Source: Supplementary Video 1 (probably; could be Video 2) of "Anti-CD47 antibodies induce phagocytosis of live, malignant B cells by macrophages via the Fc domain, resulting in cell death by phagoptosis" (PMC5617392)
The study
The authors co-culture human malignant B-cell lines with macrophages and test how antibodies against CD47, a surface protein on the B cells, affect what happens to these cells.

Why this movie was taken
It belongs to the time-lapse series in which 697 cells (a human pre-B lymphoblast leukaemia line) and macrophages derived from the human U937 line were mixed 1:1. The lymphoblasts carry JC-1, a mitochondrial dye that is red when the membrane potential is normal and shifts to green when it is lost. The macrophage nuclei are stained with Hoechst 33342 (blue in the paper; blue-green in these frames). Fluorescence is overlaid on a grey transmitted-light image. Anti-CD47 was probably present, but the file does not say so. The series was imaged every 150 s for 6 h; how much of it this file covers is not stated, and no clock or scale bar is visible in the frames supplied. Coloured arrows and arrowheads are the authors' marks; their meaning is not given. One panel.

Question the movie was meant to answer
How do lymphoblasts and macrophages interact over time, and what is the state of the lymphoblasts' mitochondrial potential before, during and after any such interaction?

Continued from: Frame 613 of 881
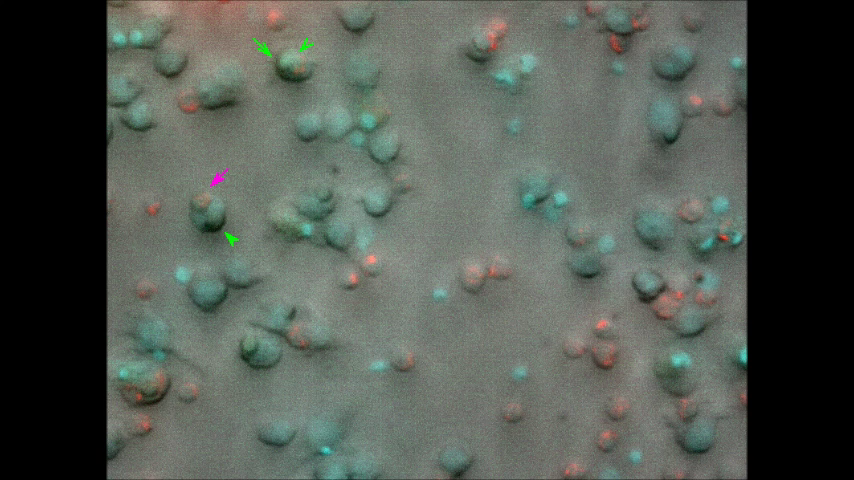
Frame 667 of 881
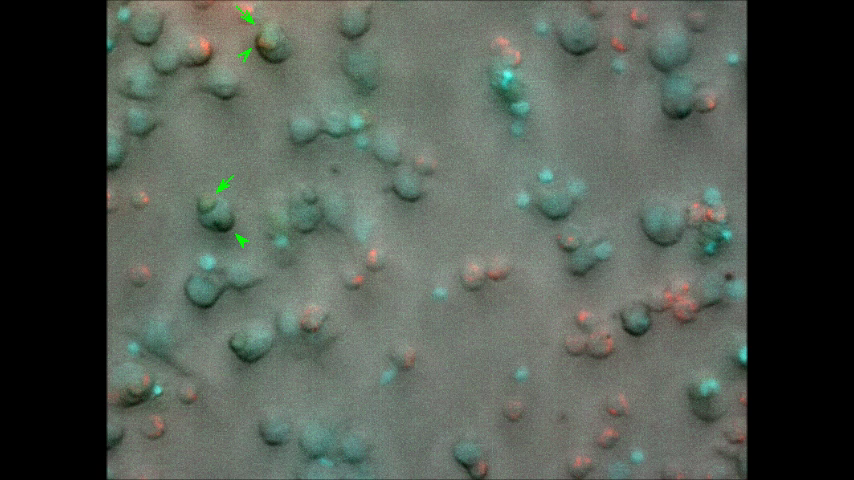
The lower marked macrophage's second prey now appears to lose mitochondrial potential, so all five marked captives, including the one first marked at the upper macrophage, have followed the same course. Over about three image steps its JC-1 aggregates fade to a dim, monomer-like patch, and the authors change its arrow to match the first prey's. This comes roughly 40 minutes after apparent capture, assuming 150 s per image, against about 27 for the uppermost macrophage's second prey. Depolarisation after capture fits, with a variable delay; phagosome maturation is the likely cause. The prey still protrudes, however, so damage within an unsealed cup or dye loss remains possible. The uppermost second prey keeps a small aggregate patch while its macrophage stretches and rounds up, so its collapse was less complete than I implied.

Free and merely touched lymphoblasts mostly stay polarised. At the lower edge, a macrophage comes back into view with a bright, polarised lymphoblast against it, probably the pair whose long hauling I followed. The granular body thins to faint remains as neighbouring macrophages pull apart, perhaps through disintegration or partial clearance.

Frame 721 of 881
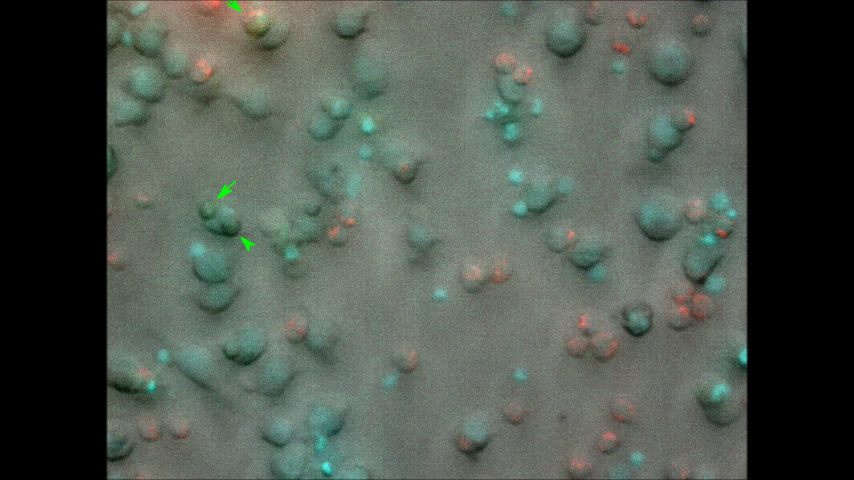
The marked macrophages now show no recovery in what they hold: the lower one keeps both lymphoblasts attached, monomer-like and without clear JC-1 aggregates. The macrophage narrows between them, leaving two round bodies on opposite sides. Such bulging fits contraction around undigested prey or incompletely closed cups, so potential loss has not yet led to visible breakdown. The uppermost macrophage's first prey, already monomer-like, emerges beside it. The authors no longer mark the second prey, and the mixed aggregate and monomer-like signal next to the first could be that cell or a passing polarised neighbour, so its final state cannot be read.

Near the lower edge, the macrophage draws the polarised lymphoblast from its side into its outline within one image step. Aggregates persist there for the rest of the interval, so uptake of a living cell is likely, with overlap the alternative; hauling may after all end in capture.

In the centre, another reaches a weakly polarised lymphoblast that ends up at its tip, still outside. On the right, a macrophage stretches away from a polarised lymphoblast group, again showing reversible contact. The granular body remains visible, so the clearance I suggested was incomplete at most.

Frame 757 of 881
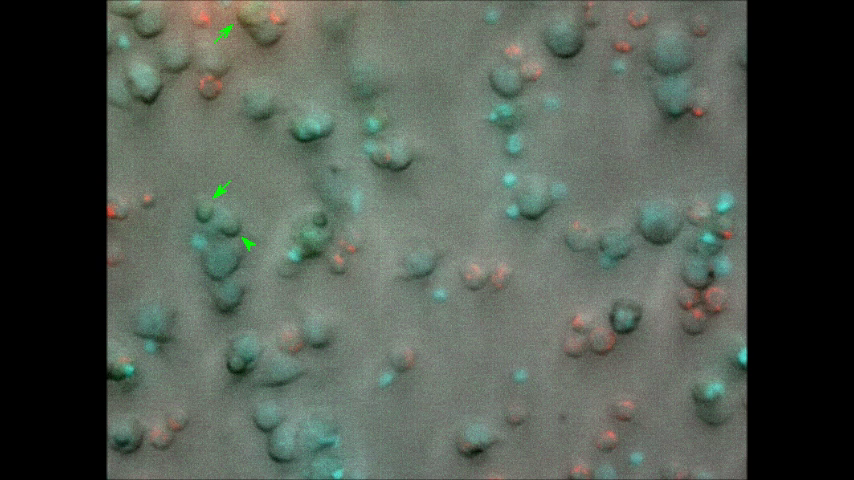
The marked macrophages keep hold of prey that show no mitochondrial recovery. In the lower one, both monomer-like lymphoblasts still bulge as intact round bodies, so loss of potential runs well ahead of visible digestion. The uppermost marked prey looks evenly monomer-like once the mixed signal beside it has gone, although the uneven background limits this. A polarised lymphoblast now touches that macrophage.

A macrophage spreads over the granular body, then contracts around it until the monomer-like granules lie within a compact outline. This is probably attempted uptake of dying material, although overlap is possible.

Nearby, the same two macrophages that stacked and parted earlier pile up again into one compact, Hoechst-bright profile that ends with two lobes. Repeated contact of this kind is adhesion between macrophages, and it makes their nuclei look brighter without any change in chromatin.

Near the lower edge, the macrophage's recent cargo keeps aggregates at its rim, but they shrink and dim to about half, perhaps the start of depolarisation. On the right, macrophages shift or round up while neighbouring lymphoblasts stay polarised and outside.

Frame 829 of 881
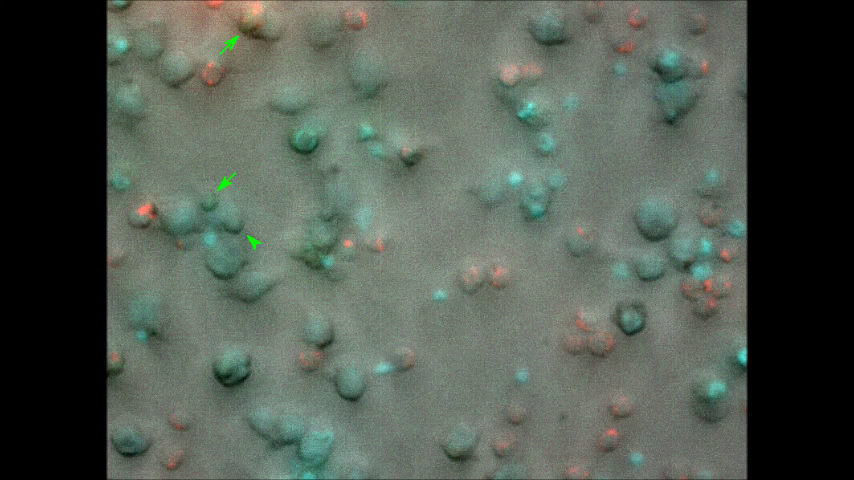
The marked captives remain depolarised, and the lower macrophage still holds both as small, intact, monomer-like bodies. Loss of potential therefore persists well before any visible breakdown. A second macrophage, arriving from the left edge beside a strongly polarised lymphoblast, leaves that living cell behind and presses against the upper captive. Attraction to damaged prey is possible, but so is chance crowding. At the uppermost prey, aggregate signal shines alongside while the authors keep their marker, so it probably belongs to a touching, polarised neighbour rather than reflecting recovery.

Near the lower edge, the recently captured lymphoblast now appears to lose its potential: its aggregates shrink to a trace and monomer-like signal takes their place inside the macrophage outline, about 17 minutes after apparent uptake, assuming 150 s per image. The polarised lymphoblast that comes to lie beside it entered separately from the lower edge while the cargo still showed aggregates, so release does not explain the loss. This unmarked cell follows the marked captives' course, only faster.

The macrophage that contracted around the granular body later separates in outline from it, and the granules spread along its lower side. That weakens my reading of uptake; a failed or incomplete cup fits better. On the right, most lymphoblasts keep their aggregates despite shifting macrophage contacts.

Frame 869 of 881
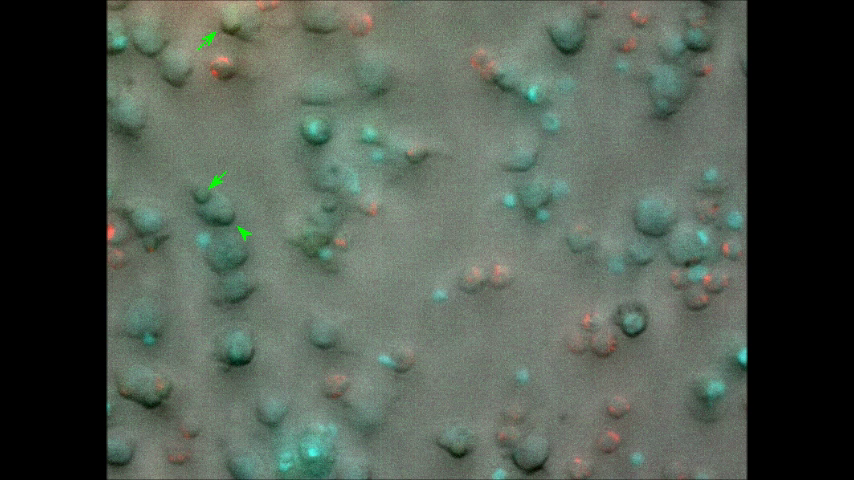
The lower marked macrophage keeps both depolarised lymphoblasts as small, intact, monomer-like bodies, while the second macrophage that pressed against the upper one lets go and draws aside. That contact was brief, so chance crowding now fits better than attraction to damaged prey. At the uppermost prey, the adjacent aggregate signal disappears and leaves a monomer-like cell, which supports my view that the signal came from a neighbour rather than from recovery.

From the left edge, a macrophage moves inward with two weak aggregate patches inside its outline. It is probably the large one that left view there earlier with aggregate-positive cargo. If so, some captured material has kept traces of aggregates for well over 40 minutes, so either its cargo lies outside a sealed phagosome or depolarisation is slower there. Near the lower edge, several Hoechst-bright macrophages crowd into one mass, probably by adhesion, with no clear prey at its centre, while the nearby macrophage's recent captive stays monomer-like.

Elsewhere a polarised lymphoblast separates from the macrophage above it, and the groups on the right keep their aggregates, though dimmer than at the start. Lasting depolarisation thus remains confined mainly to captured cells, with digestion still not visible.

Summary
Macrophages touch and tether many lymphoblasts but commit to few. From other work, CD47 signals through SIRPα to restrain uptake (PMC7520676); antibody can lift that brake, though its presence here is unconfirmed. A title card fills the first 90 frames and gives the authors' reading: macrophages phagocytose live lymphoblasts, which then die. The film then shows 44 images, each held for 18 frames. At 150 s per image it covers about 1 h 48 min, with time zero at frame 91.

At the start most lymphoblasts were free and polarised, while two marked ones already lay within macrophage outlines. These lost their JC-1 aggregates by about 10 and 25 min. Three initially polarised, arrowed lymphoblasts were then apparently captured at about 15, 35 and 45 min, so two macrophages each ended up with two prey. Their aggregates persisted, then faded by about 45, 75 and 72 min respectively, a delay of roughly 27–40 min. Two unmarked lymphoblasts did the same: one held from about 15 min faded by 55 min, and one enclosed at about 82 min faded by 100 min. A large macrophage at the left edge instead kept dimming aggregates within its outline for most of the film, so timing varies. Phagosome maturation is the likely cause, but some prey bulged out again, so closure is uncertain. At the end, marked captives that could still be followed were monomer-like and intact. One captive's marker was dropped after frame 667.

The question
The movie answers this partly, but the order of events is fairly clear. Lymphoblasts were polarised while free (frame 91), during contact, and just after apparent capture (frames 199, 361, 433, 469, 685). They lost potential only later (frames 163, 271, 433, 487, 613, 667, 829) and showed no convincing recovery by frame 869. Touch alone did not visibly depolarise them, which argues against mitochondrial collapse being required before capture. Aggregate signal in a free pair that was never captured fell by about half over the film, so slow dimming alone means little; captives went further, to no detectable aggregates with a rise in monomer-like signal, in most cases over a few images.

Enclosure remains unproven in a single transmitted-light view, and aggregate loss could include dye loss, quenching or defocus. Few cells are marked, no control is shown, and antibody treatment is unconfirmed, so the movie cannot show that anti-CD47 causes the uptake.

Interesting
1. Two macrophages held a depolarised older prey beside a polarised newer one (frames 433, 469). Elsewhere, single macrophages also engulf several antibody-coated tumour cells in sequence (PMC4622648). Each phagosome may run its own clock, from about 17 min to 40 min or more here. I am moderately sure of the contrast, less of the mechanism. A pH-sensitive prey label, a membrane-impermeant dye and confocal imaging could time sealing and acidification against potential loss; V-ATPase inhibition could test the cause.

2. Macrophages dragged, released and exchanged polarised lymphoblasts, so adhesion and commitment seem separable. Yet near the lower edge a long-hauled lymphoblast was probably the one finally enclosed (frame 685), although the pair briefly left view. I am confident that contacts broke, less that tethers caused the dragging. Tracking contact duration with membrane and actin labels, with and without CD47, SIRPα or Fc-receptor blockade, could find the commitment step.

3. Depolarised captives stayed as small round bodies and often bulged outward (frame 869). Digestion may be slow, or lymphoblasts may die in unsealed cups. I am fairly sure they persisted, unsure why. Longer three-dimensional imaging with caspase and lysosome reporters could distinguish these.

